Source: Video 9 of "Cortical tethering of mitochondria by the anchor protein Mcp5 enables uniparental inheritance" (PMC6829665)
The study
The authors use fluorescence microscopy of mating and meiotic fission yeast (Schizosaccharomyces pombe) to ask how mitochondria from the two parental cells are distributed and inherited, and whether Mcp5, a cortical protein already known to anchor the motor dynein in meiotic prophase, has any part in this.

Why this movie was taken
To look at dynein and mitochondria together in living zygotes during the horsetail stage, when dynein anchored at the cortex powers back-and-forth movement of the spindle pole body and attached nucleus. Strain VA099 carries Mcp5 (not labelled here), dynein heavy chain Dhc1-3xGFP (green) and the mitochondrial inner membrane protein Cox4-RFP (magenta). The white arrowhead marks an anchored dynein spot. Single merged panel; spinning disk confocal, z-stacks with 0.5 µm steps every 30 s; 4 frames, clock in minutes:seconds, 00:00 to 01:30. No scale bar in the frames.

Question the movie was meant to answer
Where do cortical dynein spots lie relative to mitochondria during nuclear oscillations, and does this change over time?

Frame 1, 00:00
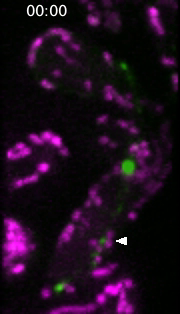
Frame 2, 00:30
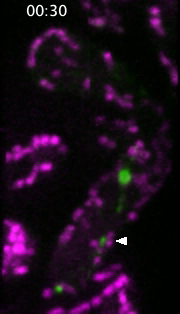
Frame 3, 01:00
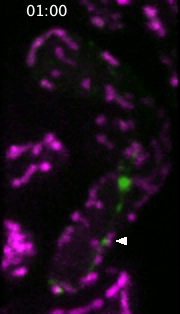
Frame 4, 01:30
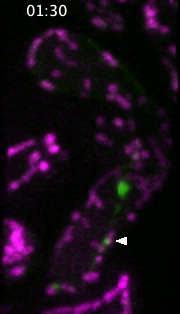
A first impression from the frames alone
A Dhc1 patch stays on the bend cluster while the SPB moves away from it. Seen: faint Dhc1 overlaps the Cox4-labelled cluster in all four frames and stays nearly still. The large Dhc1 spot (probable SPB) meanwhile moves off by about one and a half of its own widths. A patch carried with the SPB should have followed it, so the earlier description 'trailing the SPB' may be too simple. Inference: this could be a second mitochondrion-associated anchor, on the trailing side. It might act as a brake, or as a site kept ready for the return stroke. A microtubule crossing the cluster, bleed-through, or mitochondria packed against the nucleus could look similar.

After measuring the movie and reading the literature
Faint dynein beads behind the moving nucleus
In one mating yeast cell, weak dynein dots remain near a clump of mitochondria while the large dynein spot at the pole of the nucleus moves away, but the signal is better described as two dots trading brightness, probably on a microtubule track, and is not shown to be held by mitochondria.

Limits first: this is one zygote, four projected frames, no tubulin or Mcp5 label, no z-planes and no SPB reversal. The tests that would identify the anchor or its function cannot be run here.

During meiotic prophase in fission yeast, dynein pulls the spindle pole body (SPB) and nucleus back and forth along astral microtubules. The first reader saw a dynein patch stay on mitochondria at the zygote's bend as the SPB left, and proposed a second, mitochondrion-associated anchor.

The dynein signal is real in 4 of 4 frames: 44-51 grey levels above what mitochondrial brightness predicts, against a maximum of 13 on neighbouring cells' mitochondria. The SPB moves about 22 pixels, roughly 1.8 µm, without field drift, and dynein remains behind.

But it is not one stationary patch. The brightest point shifts 9 pixels, and two fixed beads about 8 pixels apart fit better than one moving bead, and much better than one fixed bead; the upper dims while the lower brightens. Nor is it shown to be on mitochondria: overlap is unusual against shifted images in only 1 of 4 frames. A single dynein dot ahead of the SPB, with no mitochondrion, stays equally still, so in this cell remaining in place does not require mitochondria.

The beads lie on a dotted dynein line through the SPB; in Fig. 5A that line continues past the cluster into the other arm. Automatic path tracing links SPB and patch better than every control direction in frames 1 and 2, is borderline in frame 3 (4 of 45 controls as good), and is not distinguished in frame 4 (9 of 53). Dynein is known on astral microtubules (PMC1885245), which extend from the bend in Fig. 1A. My inference, at about 65%, is beads on a trailing microtubule crossing mitochondria in projection.

Two fixed sites also suit ordinary cortical anchoring, about 23%. A shared mitochondria-dynein focus, about 7%, has precedent: about 13% of the paper's anchored spots colocalised, and the authors cite Kraft and Lackner 2019, which I could not open, as finding shared spots. A brake or return-stroke role is untested.

Fig. 5B shows the signal, unmarked, up to 02:00. Neither of the two other movies opened carries Dhc1, so there is no independent repeat. What is left as new is a small description of two beads trading brightness in one cell. Interest is low.

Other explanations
1. Cortical Mcp5-anchored dynein at one or two sites near the bend, mitochondria merely nearby: about 23%. For: positions best fitted as two fixed sites; beads lag the SPB; some Mcp5 foci lie along zygote sides. Against: patch is in mid-cell in projection near the inner bend, not clearly at an edge; Mcp5 favours poles. Depth untested.
2. One focus holding dynein and mitochondria, acting as brake or return-stroke anchor (first reader): about 7%. For: about 13% of the paper's anchored spots did colocalise, and Kraft & Lackner 2019 is cited as finding shared spots; frame 4 overlap is better than 96% of shifts. Against: overlap not unusual in 3 of 4 frames; signal changes site; a leading dot stays put without mitochondria. Brake or return-stroke: 0 reversals recorded.
3. Bleed-through, autofluorescence or compression: about 4%. Against: residual 44-51 against a maximum of 13-17 on reference mitochondria. For: higher green/red slope in the same zygote; no Cox4-only control of this strain.
4. Dynein particle shed by the SPB: about 1%; separate already in frame 1.

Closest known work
Nearest opened for the localisation: PMC1885245 (review): Dhc1 on astral microtubules, SPB and cortex in meiotic prophase, Mcp5 as anchor. Same localisation; no mitochondria, no bead tracking.
Nearest opened for the anchor idea: PMC6829665 (source): same cell, about 13% colocalising anchored spots, and an account of Kraft & Lackner 2019.
PMC6080947 (opened at passages): budding yeast; cites mitochondria-driven Num1 patches anchoring mitochondria and dynein; reports bud-tip Num1 independent of mitochondria.
PMC9140367 (opened) and PMC10798859 (opened, no match): nothing bearing on it.
NOT opened: Kraft & Lackner 2019 (known only via the source), Vogel et al. 2009 (memory; guessed id unavailable), Ananthanarayanan et al. 2013 (citation).
Left as new: only the description of two trailing beads exchanging brightness in one cell; no new mechanism.

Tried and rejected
Bleed-through as full explanation: rejected by regression. Drift: rejected. Robust overlap with mitochondria: not found in 3 of 4 frames. One fixed patch: fits worst; one moving bead fits worse than two fixed beads, so I dropped my earlier suggestion that a bead may move towards the SPB. Hand-drawn track can favour continuity, so it was repeated with automatic paths and null directions: holds in 2 of 4 frames, weak in the rest, and the leading dot is also unlinked in frame 1. The fits do detect known movement (SPB) and a still object (leading dot). SPB green is display-saturated, so its brightness was not used. Pixels are compressed display values; residual sums of squares compare models only and carry no p-value.

